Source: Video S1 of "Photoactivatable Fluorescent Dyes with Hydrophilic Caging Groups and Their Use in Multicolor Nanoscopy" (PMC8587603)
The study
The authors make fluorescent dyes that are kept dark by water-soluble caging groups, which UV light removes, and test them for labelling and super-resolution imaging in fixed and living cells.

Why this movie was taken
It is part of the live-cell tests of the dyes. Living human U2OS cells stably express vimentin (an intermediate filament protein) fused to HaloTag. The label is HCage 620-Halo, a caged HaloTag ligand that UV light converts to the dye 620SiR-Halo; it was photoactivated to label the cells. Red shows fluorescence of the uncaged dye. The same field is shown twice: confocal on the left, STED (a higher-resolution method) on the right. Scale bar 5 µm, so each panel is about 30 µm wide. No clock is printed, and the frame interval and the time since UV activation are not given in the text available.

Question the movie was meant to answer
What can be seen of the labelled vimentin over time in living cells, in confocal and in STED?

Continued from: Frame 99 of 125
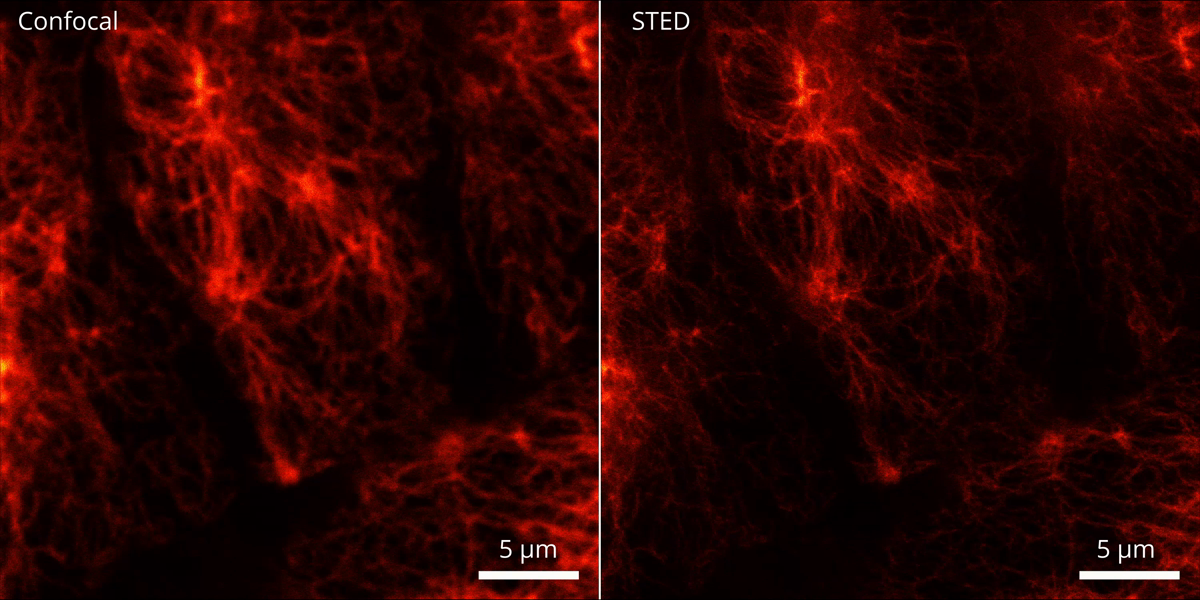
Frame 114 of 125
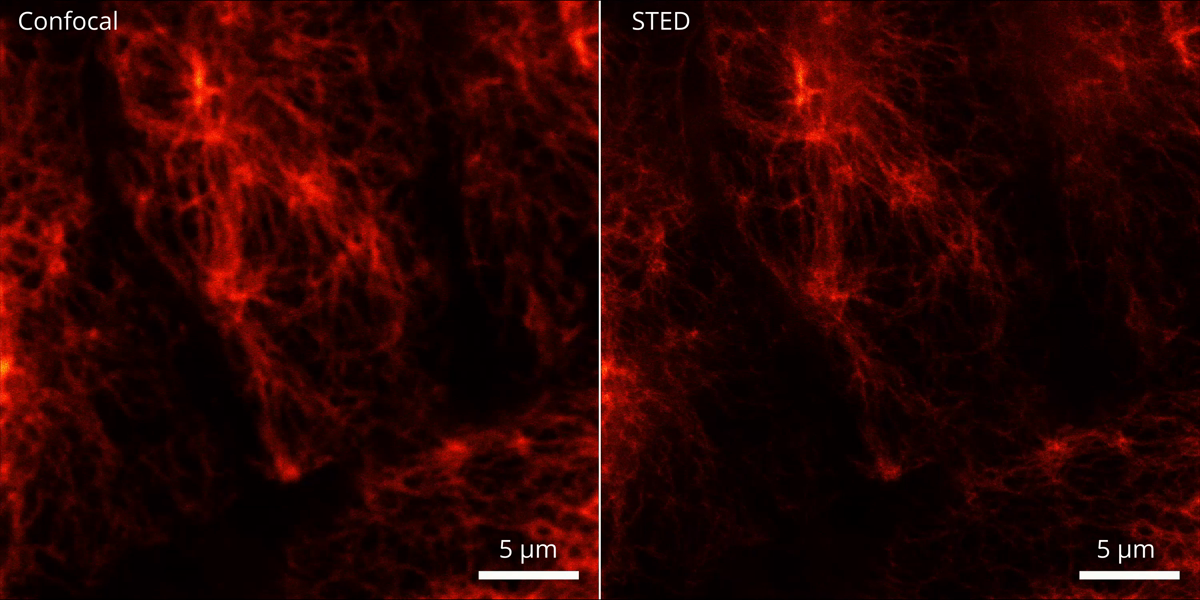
The vimentin scaffold regroups in two steps, at frames 100–101 and 113–114, matching the spacing of new images. At the first, the curved strands linking the main node to the right flank lose their clear arc, leaving shorter strands splayed from the node. The branched fan leading to the tip draws closer at both, and at the second two neighbouring strands below the node merge into one thicker stem. Filaments there have probably zipped together into a bundle under motor or actin-driven forces, continuing the approach seen at frame 89. The ring, central bundle and the cross-links beside it persist.

Along the upper border of the lower-right mesh, one of the two vimentin foci brightens by about a quarter at the first step, although the field fades by about 5%. This border has by now moved roughly 0.3 µm from its place in the early images, away from the tapered tip. The tip has moved a similar distance the other way, so the two margins are separating, perhaps by retraction.

In the left-hand cell, one of the paired spots fades at the first step while its partner stays, so the second focus was short-lived or left the focal plane. Fine strands there dim more than the rest, in both modes. Bleaching probably contributes, with defocus possible; filament loss is not shown.

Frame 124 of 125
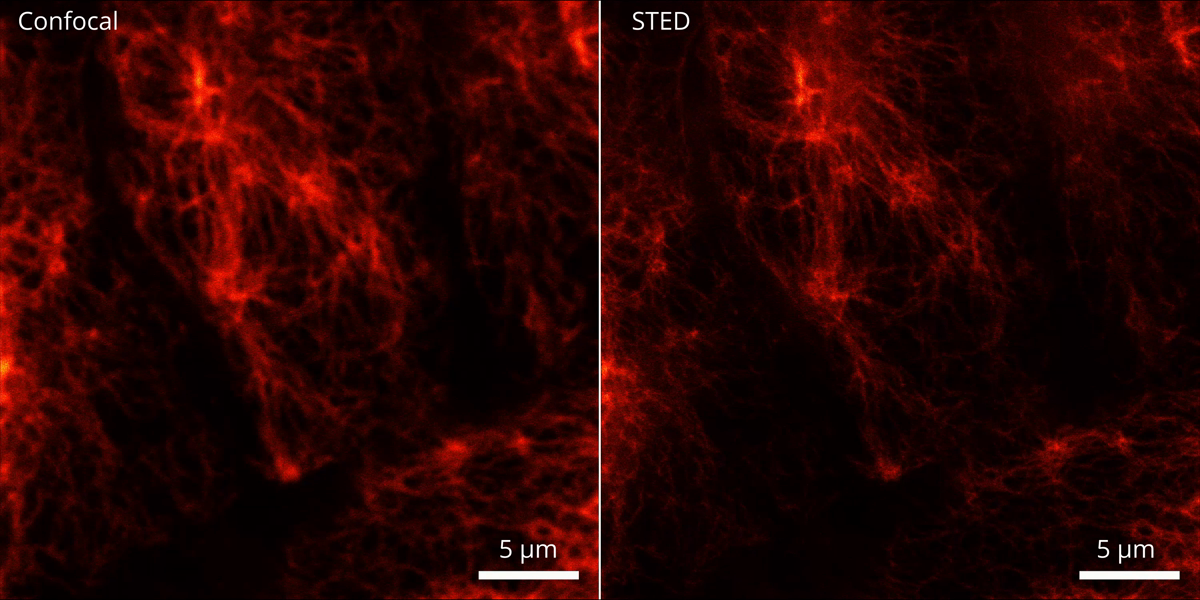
The vimentin network shows no visible change over these last ten frames. The splayed strands beside the main node, the narrowed strand below it and the tapered tip match in both confocal and STED, so this is most likely still the image that appeared by frame 114. It gives no new evidence on filament movement or dye loss.

The held STED image does show how the tip is connected. The strand leaving the node forks about halfway: one arm continues faintly to the tip, while finer branches spread into the mesh on its right. Short strands also splay from the tip itself, so it is probably a convergence point for several filaments, perhaps anchored, rather than one bundle's blunt end.

Across roughly ten distinct images, the movie shows fine strands regrouping between lasting nodes. It gives no rates without a frame interval, and it cannot separate subunit exchange or disassembly from movement, defocus and bleaching.

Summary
Vimentin forms a flexible cage of filaments in these U2OS cells. In other work it exchanges subunits, can be severed and rejoined, and is moved by microtubule motors [PMC12989643] and coupled to actin [PMC12127793]. The movie holds ten images for 12 to 13 frames each, so rates are unknown. Labelling comes first: signal rises 1.7-fold at frame 14, 13% at 26 and 3% at 39, in place on existing filaments. The gain is largest at the upper edge and almost absent at the lower one. The likely cause is uncaged dye still entering cells and binding HaloTag, seen either through a slow scan or as a gradient in dye arrival. From frame 51 signal falls 2–7% per image, probably by bleaching. Throughout, nodes and thick bundles persist while fine links regroup: the main node loosens by 76, a Y-shaped junction forms by 64 and breaks at 89, and strands below the node draw together from 89 and merge by 114. The tapered tip creeps about 0.3 µm toward the main node while the lower-right mesh border moves a similar distance away from it. Filaments are probably sliding and re-bundling between lasting but movable junctions.

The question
The movie answers it partly. Labelled vimentin can be followed as a recognisable network in living cells through all ten images, in both modes. Confocal shows the overall architecture, brightening (1, 14, 26) and later regrouping (51, 76, 89, 114). STED separates strands that confocal merges, most clearly in the lower-right mesh and the strands between main node and tip (62, 89, 124), although each may still be several filaments. By the end, STED and confocal have each lost about a quarter or slightly less of their peak signal, so faint strands become harder to follow, but STED does not fade faster. Both modes appear together in every image, so their separate bleaching rates cannot be told. The movie cannot give speeds or measured resolution, and without a pre-activation image it does not show how dark the caged dye was.

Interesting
1. Vimentin gathers into two compact foci along the upper border of the lower-right mesh, diffuse at frame 20, clear from 39, and brighter still at 101 in one of them while the field fades. They could be adhesion-linked junctions or filament tangles. The change is well supported; its cause is not. Image paxillin and plectin together with vimentin, taking z-stacks.

2. The tip and the facing mesh border move apart, each by about 0.3 µm, in steps of tens of nanometres, in both modes. The field as a whole drifts by less than 20 nm, so stage drift is not the cause. Two cell margins may be retracting, perhaps from light stress, but no membrane is labelled and a change in cell height remains possible. Add a membrane marker, vary UV and STED dose, and include a low-light control.

3. Below the main node, neighbouring strands about 0.35 µm apart at frame 76 come to about 0.25 µm at 89 and merge by 114, as if zipping into a bundle. Confidence in the convergence is moderate; cross-linking is a guess, since strands could overlap at different heights. Compare z-stacks at matched light doses, with kinesin or myosin inhibited or plectin removed, and track a photoconverted vimentin patch.

